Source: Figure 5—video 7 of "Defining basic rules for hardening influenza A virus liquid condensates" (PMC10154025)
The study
In infected cells, viral ribonucleoproteins (vRNPs: viral RNA, nucleoprotein NP and polymerase) gather in cytosolic viral inclusions together with the host protein Rab11a. The authors change temperature, component concentration or interactions between vRNPs, and measure how the inclusions respond.

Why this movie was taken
It is the endogenous-Rab11a condition of a fluorescence loss after photoactivation (FLAPh) test, to be compared with cells overexpressing GFP-Rab11a. Human lung A549 cells were infected with PR8 virus, made to express GFP and paCherry-NP, and given DMSO (vehicle only); imaging was at 12–16 h post-infection. Only the red channel is shown: paCherry-NP, a photoactivatable NP standing in for vRNPs, which is switched on by 405 nm light. GFP is in a separate video. The red circle is presumably the activated region; the paper does not label it, nor say whether the first frame precedes activation. One panel, 1 s per frame, printed clock 00:00:00 to 00:01:58 (about 2 min), scale bar 10 µm.

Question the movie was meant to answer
How does the paCherry-NP signal in the activated region change over time, and where in the cell is signal seen?

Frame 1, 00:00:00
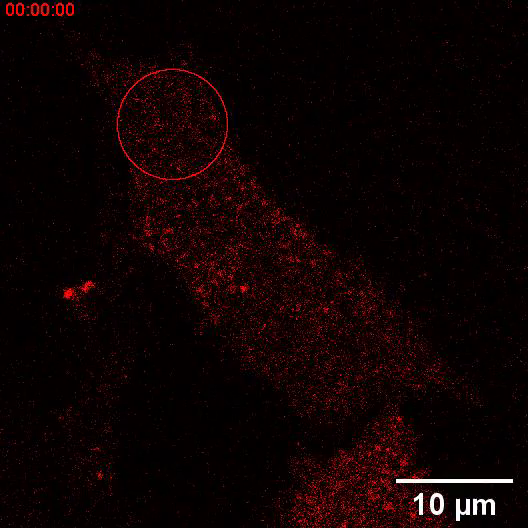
An influenza-infected A549 lung cell is assembling new viral genomes. In infected cells generally, each of the eight RNA segments is wrapped in NP with a polymerase at its ends, made in the nucleus and exported as a vRNP. In the cytosol, vRNPs associate with Rab11a, normally a recycling-endosome GTPase, and gather into inclusions thought to help different segments meet before packaging. Earlier work found these inclusions liquid-like, fusing, dividing and exchanging material.

This test asks how readily vRNPs move when Rab11a is at its natural level and only vehicle is present. A 405 nm pulse should make paCherry-NP visible in one part of the cell. Loss of signal there, and gain elsewhere, would report movement out; bleaching could mimic the loss, and NP outside vRNPs could contribute too.

The cell now looks unactivated: its circled end, about 9 µm across, is no brighter than the rest and even slightly dimmer than the cell middle. The faint signal throughout the elongated cell, and in the brighter cell below it, is probably autofluorescence, bleed-through or a little already-converted NP. Distinct inclusions cannot be identified; the few bright spots, including a pair outside this cell, lie away from the circle and cannot be assigned to vRNPs.

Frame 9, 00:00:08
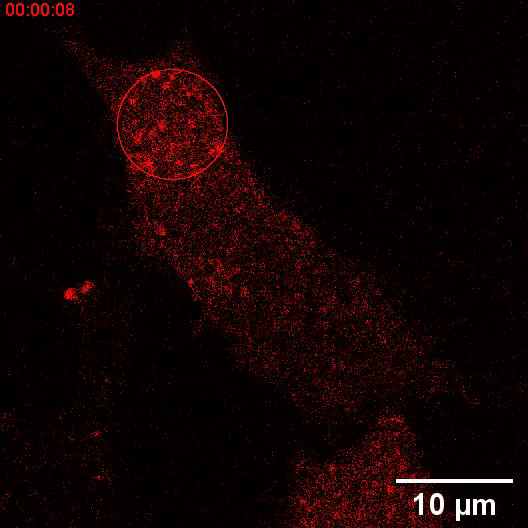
The 405 nm pulse has now switched on paCherry-NP in the circled end of the cell, confirming that this is the activated region and that the opening frames came before activation. The circled end stays dim through 6 s, then is about three times brighter by 8 s. NP appears there in two forms: roughly ten spots, up to about 1 µm across, over a diffuse haze. Because the spots show up with the light, they were almost certainly already assembled and only became visible; they are probably vRNP inclusions, although Rab11a is not shown.

The haze is probably NP or vRNPs outside inclusions. The cell's tapered tip brightens too, and so does the adjoining cytoplasm, strongly in the first 4 µm beyond the circle and progressively less out to roughly 10 µm. Freely diffusing NP would give such a gradient within a second or so, but scattered activating light would look the same. The far end of the cell, more than 20 µm from the circle, and the neighbouring cell show no gain yet, which fits a local source that has not had time to spread.

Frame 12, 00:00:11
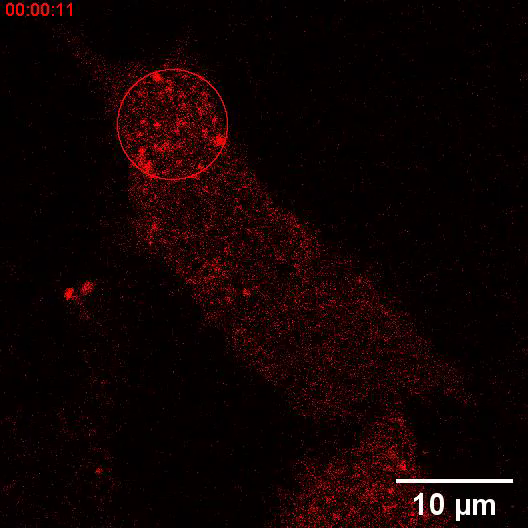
Freshly activated NP is spreading through the cell as haze while the inclusions hold on to theirs. Over these 3 s the diffuse signal between the spots loses about a quarter of its gain and the tapered tip almost half, whereas the three largest spots, all near the edge of the activated region, stay bright. At the same time the cell body more than 14 µm away, which had not changed at 8 s, begins to brighten faintly along its length. A delayed rise there is hard to explain by scattered activating light. It fits a small, freely diffusing pool, probably NP outside vRNPs, since no inclusion travels that far in so short a time. Bleaching may add to the loss.

The inclusions themselves are mobile over short distances. The one at the cell's side border shifts by about 0.7 µm toward the tip, and the one on the opposite side stretches into two adjoining lobes, which could be deformation, splitting or two neighbours meeting. Smaller spots rearrange too much to follow at the 1.6 s between new images. A spot in the mid-cell was already present before activation.

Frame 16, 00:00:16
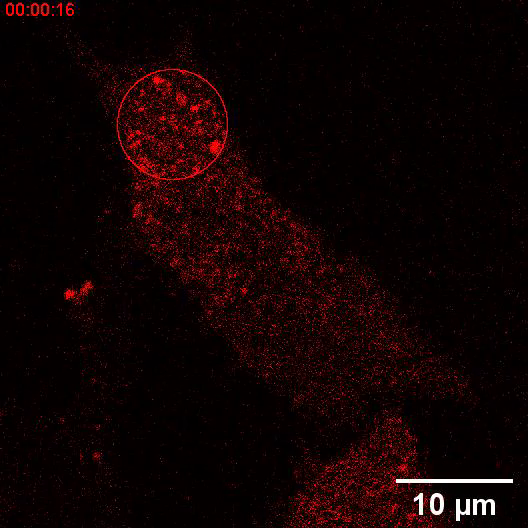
A fast pool of activated NP has now reached the far end of the cell, while the inclusions in the activated end still hold much of theirs. The far end brightens by about a fifth between 11 and 14 s, diffusely and without spots, whereas the neighbouring cell does not. That speed suits freely diffusing NP and is too fast for inclusions, which shift by about 1 µm over the same time.

The inclusion near the tip and the one at the side border remain compact and bright. The latter drifts slightly outward, then back inward by under 1 µm, so its earlier run toward the tip was not sustained. Opposite it, the two-lobed inclusion broadens and dims by 14 s; it may be splitting, losing vRNPs or leaving the focal plane. A compact spot between the centre and the bright border inclusion becomes distinct at 12 s and stays nearly still.

Just outside the circle, beside that two-lobed inclusion, a spot becomes distinct at 12 s about 2 µm beyond the boundary and lies about 1 µm farther out along the cell border by 14–16 s. It may be a small vRNP cluster being carried away, although its crossing was not seen and weak signal was already nearby.

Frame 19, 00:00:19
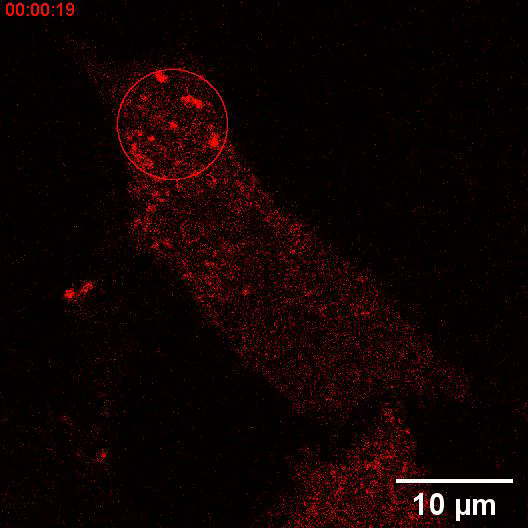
Two vRNP inclusions in the activated end come into contact. The compact one noted earlier and a neighbour lie about 1.4 µm apart at 16 s, fainter signal spans the gap at 17 s, and by 19 s they form one elongated body with two lobes less than 1 µm apart. This would fit the start of liquid-like fusion, but the pair has not rounded up, so docking or overlap in projection remains possible.

The tip inclusion stays bright and moves outward by roughly 0.4 µm, while the side-border inclusion loses its compact outline, perhaps by deforming, shedding material or shifting focus. A spot also becomes distinct near the centre. The haze between inclusions has lost about half of its early gain while the brightest bodies have not dimmed, as expected if unbound NP disperses faster.

On the opposite border, the spot moving away from the activated region is about 4 µm beyond it by 17 s and stays there at 19 s, a run of roughly 2.4 µm at about 0.5 µm/s. Other faint spots lie along the same border, so its identity is only probable. The far end of the cell keeps its faint, diffuse gain.

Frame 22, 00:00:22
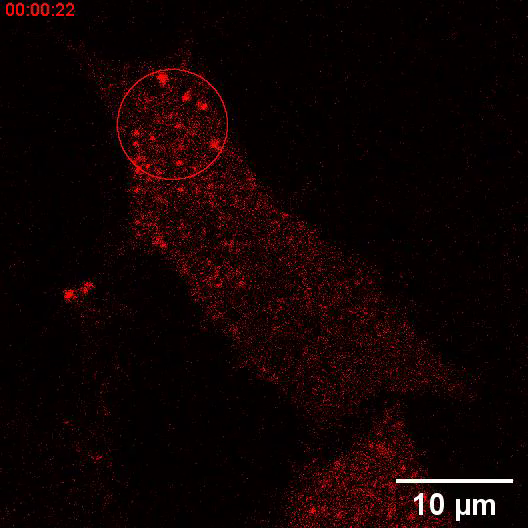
The two vRNP inclusions that met earlier separate again. They remain in contact at 21 s, with their centres about 0.9 µm apart, then lie about 1.6 µm apart as compact spots with a dark gap at 22 s. This weakens the earlier suggestion of fusion: a brief docking, or two inclusions passing in projection, now fits better, although splitting after a partial merger cannot be excluded. Any NP exchanged during contact would go unseen, since both were activated.

The tip inclusion and the one at the side border next to the cell body stay bright and nearly in place, while the central one dims by 22 s, through loss of material or a shift in focus. Along the opposite border, the patchy signal resolves into several small spots, some at the circle's edge. Faint spots also lie 1–2 µm beyond it, perhaps small inclusions carrying activated vRNPs out, but none can be traced across the boundary. The far end of the cell is still slightly brighter than before activation, a diffuse gain that now neither grows nor forms spots.

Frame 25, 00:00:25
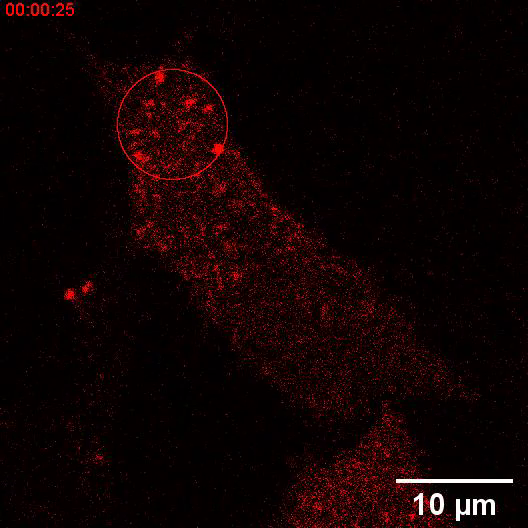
The same two vRNP inclusions touch again and part again, so they behave as neighbours in repeated, brief contact rather than as one fusing body. Signal bridges them into a streak almost 2 µm long at 24 s, and by 25 s they are two spots about 1.5 µm apart. Tethering to shared Rab11a membranes or a microtubule could produce this, as could passing at different depths.

The side-border inclusion edges outward by about 0.5 µm to the activation boundary and becomes more compact and brighter. Because activation has ended, that gain probably reflects refocusing or gathering of NP already switched on. The smaller inclusions reshuffle: one appears nearer the tip, while the one closest to the cell body fades.

In the cell body, the mid-cell spot that was present before activation shifts by almost 1 µm toward the activated end and is brighter by 25 s. It may have met another inclusion, taken up activated NP or moved into focus. A faint patch about 2 µm beyond the circle is present at 24 and 25 s but not clearly at 22 s, its path unseen. The diffuse gain at the far end falls back, as bleaching or further dilution would produce.

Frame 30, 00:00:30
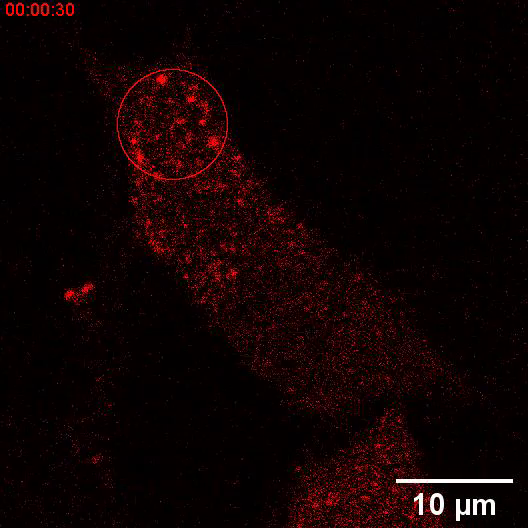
The inclusions in the activated end keep their switched-on NP while being carried about independently, so reshuffling is outpacing visible loss from them. The side-border inclusion reverses its outward run, moving about 0.7 µm inward and toward the tip by 29 s, and becomes less compact by 30 s, so it did not leave the activated region. The two inclusions that touched repeatedly now draw apart, to roughly 2 µm. One stays nearly still while the other shifts toward the cell body, perhaps by more than 1 µm, though its identity between 29 and 30 s is uncertain. A firm tether therefore looks less likely.

In the adjacent cell body, a small spot near the cell border, 1–2 µm beyond the activated region, holds its place from 27 to 30 s. It outlasts frame-to-frame flicker and may be an exported vRNP cluster, but its crossing was not seen. The mid-cell spot settles about 1.4 µm from where it lay at 21 s and stays brighter than it was before activation, so it is a possible recipient of activated NP. The nearer cell body looks more speckled, while the far end is close to its starting level.

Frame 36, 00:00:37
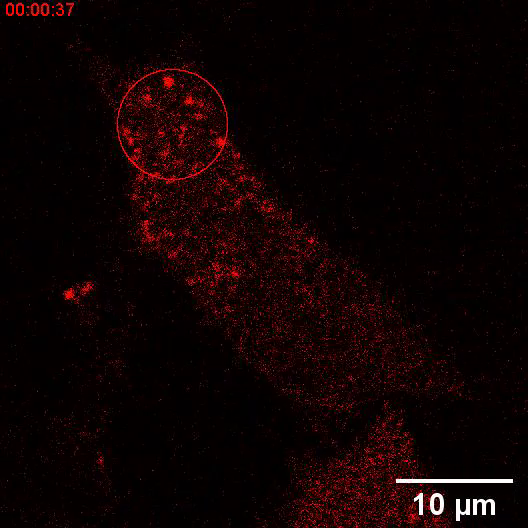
The switched-on NP in the activated end is thinning unevenly, with some inclusions holding theirs while others fade. The tip inclusion stays compact and bright though it shifts about 0.6 µm, whereas spots along the border opposite the side-border inclusion break into several dimmer ones, and two near the cell-body edge, distinct at 34 s, are no longer clear by 35 s. Loss of vRNPs, splitting or a move out of focus would each fit, and bleaching alone should have dimmed all of them.

The side-border inclusion moves outward by about 0.6 µm, mostly after 35 s, and reaches the activation boundary a second time without yet crossing it. The two repeatedly touching inclusions draw back from about 2.2 to 1.7 µm by 35 s, bridged by faint signal, so a loose or shared attachment remains possible.

The small spot just beyond the circle persists but weakens by 37 s. Near-body patches gather along both cell borders, of untraceable origin; the far end shows no clear gain.

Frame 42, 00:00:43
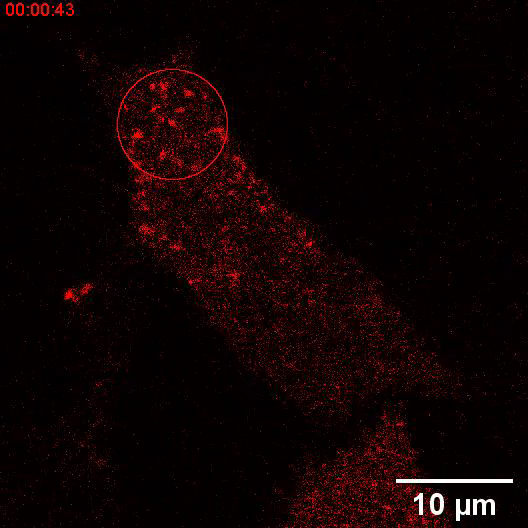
The tip inclusion changes shape and appears to break up, showing that even the steadiest vRNP body is deformable. It is compact at 37 s, stretches at 38 s, stays elongated and dims through 42 s, and by 43 s two small spots about 0.9 µm apart lie near its last position. Division would suit a liquid-like inclusion, but loosely docked clusters separating, or an arriving neighbour, would look similar.

The side-border inclusion slides nearly 1 µm toward the tip, brightest and most compact at 40 s, then thins into a streak by 43 s. Here the activation boundary nearly coincides with the cell's edge, so its earlier outward runs were probably limited by the cell periphery and say little about export.

Spots in the centre reshuffle too much to track. In the adjacent cell body, a patch along the border, about 4–5 µm beyond the circle, persists throughout, yet no inclusion is seen travelling there. The far end shows no clear gain.

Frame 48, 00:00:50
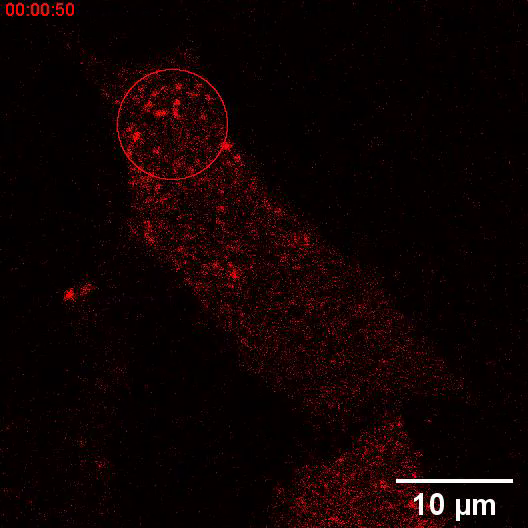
A vRNP inclusion now appears to reach, and perhaps just cross, the activation boundary, making it the best candidate so far for export from this border. The side-border inclusion, a streak at 43 s, gathers into a compact body by 46 s after moving about 0.7 µm along the cell edge toward the cell body. It is lost at 48 s, but a bright spot lies another 0.6 µm along the same path at 50 s, straddling the boundary. This steady course would suit transport along a microtubule, though the gap leaves its identity uncertain, and the earlier outward runs reversed.

Near the tip, the separated spots do not rejoin; they reshuffle and are dimmer by 50 s, so loss of vRNPs, further splitting or defocus are possible. The inclusion on the opposite border stays bright and almost still, arguing against uniform bleaching alone. Central inclusions regroup into two short elongated bodies.

The mid-cell spot, there since before activation, keeps its new place and is brighter than it was then, while the far end of the cell slowly dims. Capture of activated NP could cause that, as could a merger or better focus.

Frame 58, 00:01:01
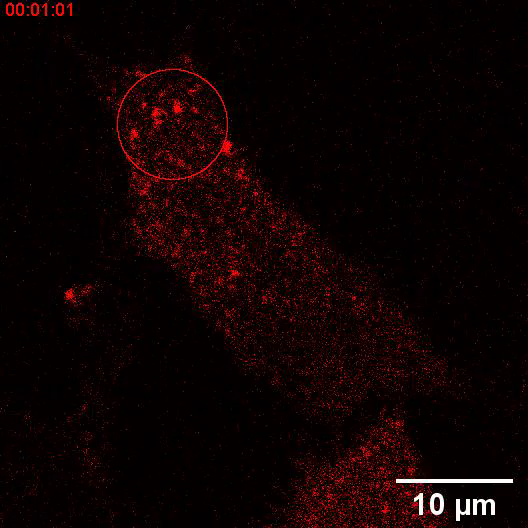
The inclusion that reached the activation boundary stops there, so its run along the cell edge has not become transport into the cell body. It dims at 51 s, then from 53 s stays within about 0.4 µm of the same point, becoming compact and bright again by 58 s. Docking at the cell periphery or reaching the end of a track would fit. The brightening probably means refocusing or gathering of NP already switched on.

On the opposite border, an elongated body about 1–2 µm long lies across the boundary at 51–53 s and separates by 55–58 s into several spots, some just outside. vRNPs may be leaving there too, in smaller pieces, although no single piece is followed across.

In the centre, the two elongated vRNP bodies remain distinct, about 1.4 µm apart at 50 s and nearly 2 µm at 61 s. One rounds up and hardly moves. The opposite-border inclusion also persists, while many smaller spots have faded, suggesting that larger inclusions retain NP longer, although some small ones may have joined them or left focus. Faint patches beyond the circle on the tip side have no traced path. The border patch 4–5 µm into the cell body disperses, and the far end shows no gain.

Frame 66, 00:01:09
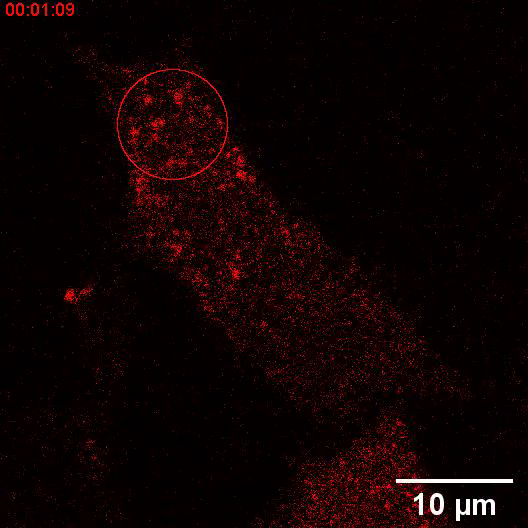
A vRNP inclusion now leaves the activated end of the cell, the clearest traced export so far. The side-border inclusion moves about 0.8 µm along the cell edge by 64 s and stays compact and bright, so its centre lies clearly beyond the activation boundary. It reaches about 1 µm out by 66 s, then slows and dims. Its stop at the boundary was therefore a pause, not the end of a track. Intermittent motion is known for vRNPs on microtubules, but their runs there are mostly 0.75–2 µm/s (PMC3120830); this inclusion averages only about 0.2 µm/s, so short runs between pauses or slow drift with a membrane both remain possible.

A fainter spot already ahead of it brightens at 68 s as the exported inclusion dims, and by 69 s patchy signal links their positions. NP may be passing between them, though splitting or refocusing is possible.

In the activated end, one central inclusion compacts at 66 s, then loosens into several lobes, while the other fragments and its remains shift toward the tip by 69 s. The opposite-border inclusion persists almost still. About 6 µm into the cell body, a border spot is distinct from 64 s, its origin unseen; the far end shows no gain.

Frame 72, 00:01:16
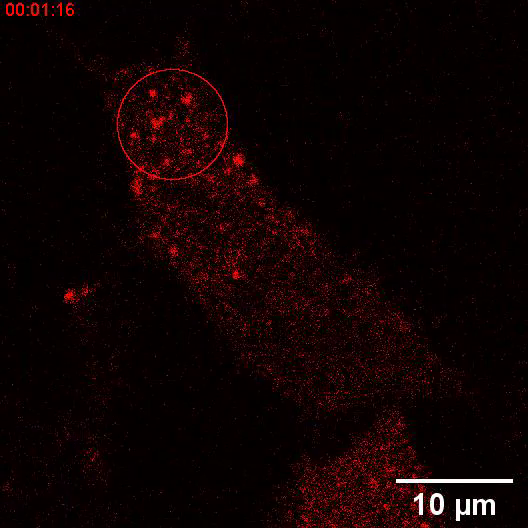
The exported vRNP material stays outside the activated end. The patchy signal along the cell edge regathers within a few seconds. From 72 s, two spots about 2 µm apart hold their places. The nearer, about 1.8 µm past the boundary, goes from a streak at 72 s to a compact, bright body by 76 s. It lies where a small spot had sat since 27 s, so the exported inclusion may have stopped at, and perhaps joined, a resident cluster. The other spot sits farther along the same edge, toward the cell body. Division is also possible; the lineage cannot be followed through 71 s.

Near the tip, two small spots about 0.9 µm apart at 72 s, apparently derived from one of the central inclusions, become one elongated body at 74 s and a compact one by 76 s. Unlike the earlier contacts, this pair rounds up, so liquid-like fusion is plausible, although one spot could simply have left focus. The other central inclusion changes outline in place.

Beyond the opposite border of the activated region, another body is compact and bright 1–2 µm outside by 76 s, so activated vRNPs probably gather on that side too. The far end shows no gain.

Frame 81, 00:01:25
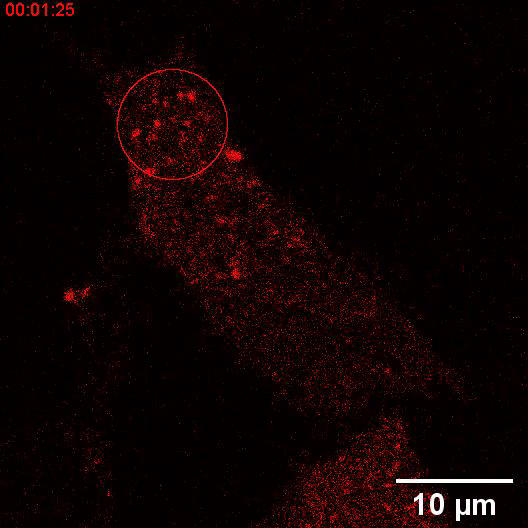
The exported vRNP inclusion has stalled outside the activated end while still deforming, so leaving this region is not the start of a continuous run into the cell body. It wavers by less than 0.5 µm, ends slightly closer to the boundary, and alternates between a streak (79 s), a compact body (81–82 s) and a body stretched along the cell edge (85 s). A pliable inclusion held at the periphery would fit, though focus shifts contribute. Its neighbour farther along the edge becomes faint.

Near the tip, the pair thought to have fused again shows a smaller lobe about 0.9 µm away by 85 s. This weakens the fusion reading, although renewed splitting or a newcomer is possible. The central inclusion shrinks unevenly, whereas the opposite-border one persists almost still.

In the cell body, the border spot 6 µm out disperses by about 79 s. A patch nearly 10 µm from the circle comes and goes from 81 s, untraced. The far end shows no clear gain.

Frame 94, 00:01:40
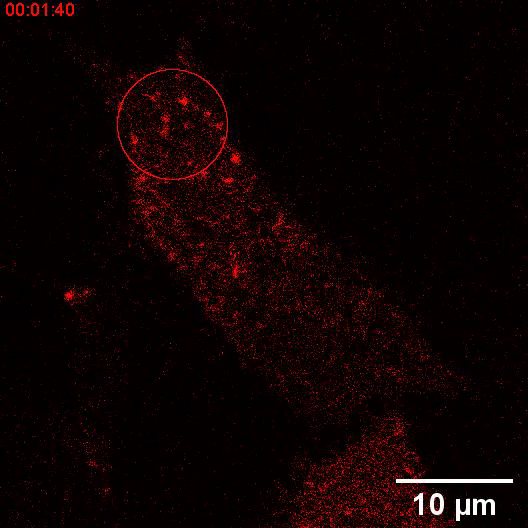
The exported vRNP inclusion remains near the boundary, where it deforms and perhaps divides rather than travelling on. It is compact at 87 s, stretches back along the cell edge to touch the boundary at 90 s, and is compact and bright again at 92 s. By 95 s it is a dimmer streak, with one spot just inside the activated region and another about 2 µm deeper in the cytoplasm. A compact body has regathered by 100 s with the deeper spot beside it. Shedding small pieces in both directions would fit, but neither spot is traced from the inclusion, and neighbours entering focus would look similar.

In the activated end, the body that formed near the tip at 74–76 s shifts within about 1 µm and stays bright; it is not the original tip inclusion, which broke up by 43 s. The central body gives way to two adjoining lobes about 1 µm apart. The opposite-border inclusion, almost fixed in place, is now fainter, so its NP retention is not indefinite, though bleaching or defocus may contribute.

The mid-cell spot intermittently elongates and stays brighter than before activation, although most of the cell has dimmed. The far end shows no gain.

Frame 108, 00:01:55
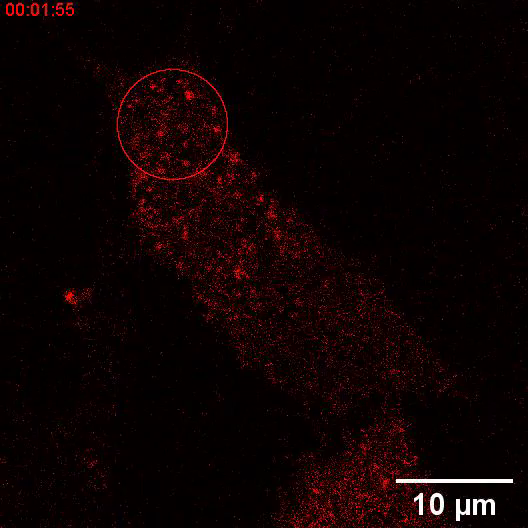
The exported vRNP inclusion shrinks to a small, dimmer spot over this interval, so its material is probably dispersing, breaking into smaller pieces or leaving focus. It dims by 102 s, is not distinct at 105 s, and a smaller spot reappears at nearly the same place by 106–111 s. It fades at 113 s but is faintly present again at 115 s, so some material stays at the stall site. Several small spots then lie along the same cell edge, about 3–8 µm beyond the activated region. Fragments carried along the periphery would fit, but none can be traced from the inclusion, and that edge was already patchy.

In the activated end, the body near the tip shifts by about 0.9 µm and is still bright at 115 s, despite dimming in between. The opposite-border inclusion, the steadiest until now, is no longer distinct by 113–115 s, and the two central lobes give way to smaller spots. vRNP inclusions thus keep NP for very different times, although bleaching and focus contribute; in other work too, exchange after bleaching varied widely between inclusions (PMC6456594). The nearer cell body is now almost as speckled as the activated end; the far end shows no gain.

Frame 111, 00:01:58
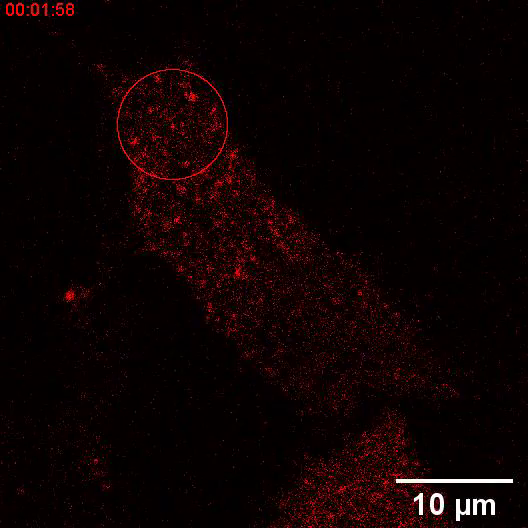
The activated end of the cell finishes the two minutes with about a fifth of its early NP gain, now about as bright as the adjoining cell body. The simplest overall reading is that unbound NP dispersed first and inclusions then lost vRNPs unevenly. The gain summed over the whole imaged cell has also largely gone, so bleaching or loss from the focal plane must account for much of the fade.

Over these last 3 s, the body near the tip shifts by about 0.4 µm and flares at 116 s before dimming, so one bright body still retains NP. On the border opposite the former side-border inclusion, a compact spot appears by 118 s; if it is the steady inclusion lost earlier, its disappearance was partly defocus.

Just beyond the boundary, a small spot is distinct at 115 and 118 s near the exported inclusion's stall site, so some of that material may remain. The edge spots farther along blur into patches, giving no further support for transported fragments. The cytoplasm in the first 4 µm beyond the circle is still brighter than before activation, while the far end is now dimmer than at the start. Apart from the early diffuse spread, redistribution of NP has therefore stayed mostly local.

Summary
In influenza-infected cells generally, NP-coated vRNPs leave the nucleus and gather with Rab11a in cytosolic inclusions that are thought to bring genome segments together. Here the paCherry-NP in one end of the cell was dim through 6 s and switched on by 8 s, appearing as about ten spots (probably vRNP inclusions) over a haze. The haze lost half its gain by about 19 s, while the far end of the cell brightened by about a fifth and then fell back by 24–25 s, which fits fast diffusion of NP outside inclusions. The inclusions stayed brighter for longer while they jiggled, deformed and touched. Two met and parted at 19–22 s and again at 24–25 s, and the tip inclusion seemed to break up at 37–43 s. The side-border inclusion reached the activation boundary by 50 s, paused, and was outside by 64–66 s. It then stalled and shrank to a small spot after about 102 s. By 118 s the activated end had faded to about the brightness of the adjoining cell body, with few distinct inclusions left.

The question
Partly answered. The paCherry-NP signal in the activated end rises about threefold between 6 and 8 s, then declines unevenly, the haze first and the inclusions later: half of the gain is left at about 40 s and a fifth at 118 s. Signal outside it is strongest within about 4 µm of the boundary, where the rise lasts to the end. A diffuse rise reaches the far end from about 11 to 23 s only. A spot beyond the opposite border moves about 2.4 µm away at 12–17 s, and one inclusion crosses the boundary at 61–66 s and still lies outside at 76 s. The nearer cell body becomes more speckled. The mid-cell spot was present at 0 s, but it shifts about 1.4 µm at 21–27 s and brightens, so it may have taken up NP, merged or come into focus. The gain summed over the cell also fades, so bleaching and loss from focus prevent a measured rate of vRNP exit, and one cell cannot show what Rab11a level does.

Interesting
1. The far end brightened seconds after activation, without spots. A freely diffusing NP pool is likely, so early loss in FLAPh may report unbound NP more than vRNPs. Fairly confident in the rise, moderate in the cause. Test: repeat with NP that cannot join vRNPs and with a bleaching control.

2. Inclusions lost NP at very different times: a body near the tip, apparently derived from a central inclusion, was still bright at 115 s, while the largest one on the opposite border faded by about 40 s and smaller ones by 61 s. Composition or surroundings may set retention, and exchange also varied widely in other work (PMC6456594). Moderate confidence, because defocus contributes and identities were interrupted. Test: fast volumetric FLAPh, relating loss to inclusion volume and Rab11a content.

3. The exported inclusion paused at the boundary (53–61 s), moved at only about 0.2 µm/s, then stalled where a small spot had sat since 27 s. vRNP runs on microtubules are mostly faster (0.75–2 µm/s, PMC3120830), so short runs, membrane drift or docking are possible. Fairly confident in the movement, low confidence in the mechanism. Test: track inclusions with labelled microtubules, with and without nocodazole, and with an ER or plasma-membrane marker.

4. Two inclusions made repeated contact without lasting fusion (19–25 s), through tethering, a surface barrier or passing at different depths. Low confidence. Test: 3D imaging with only one of two neighbours activated.

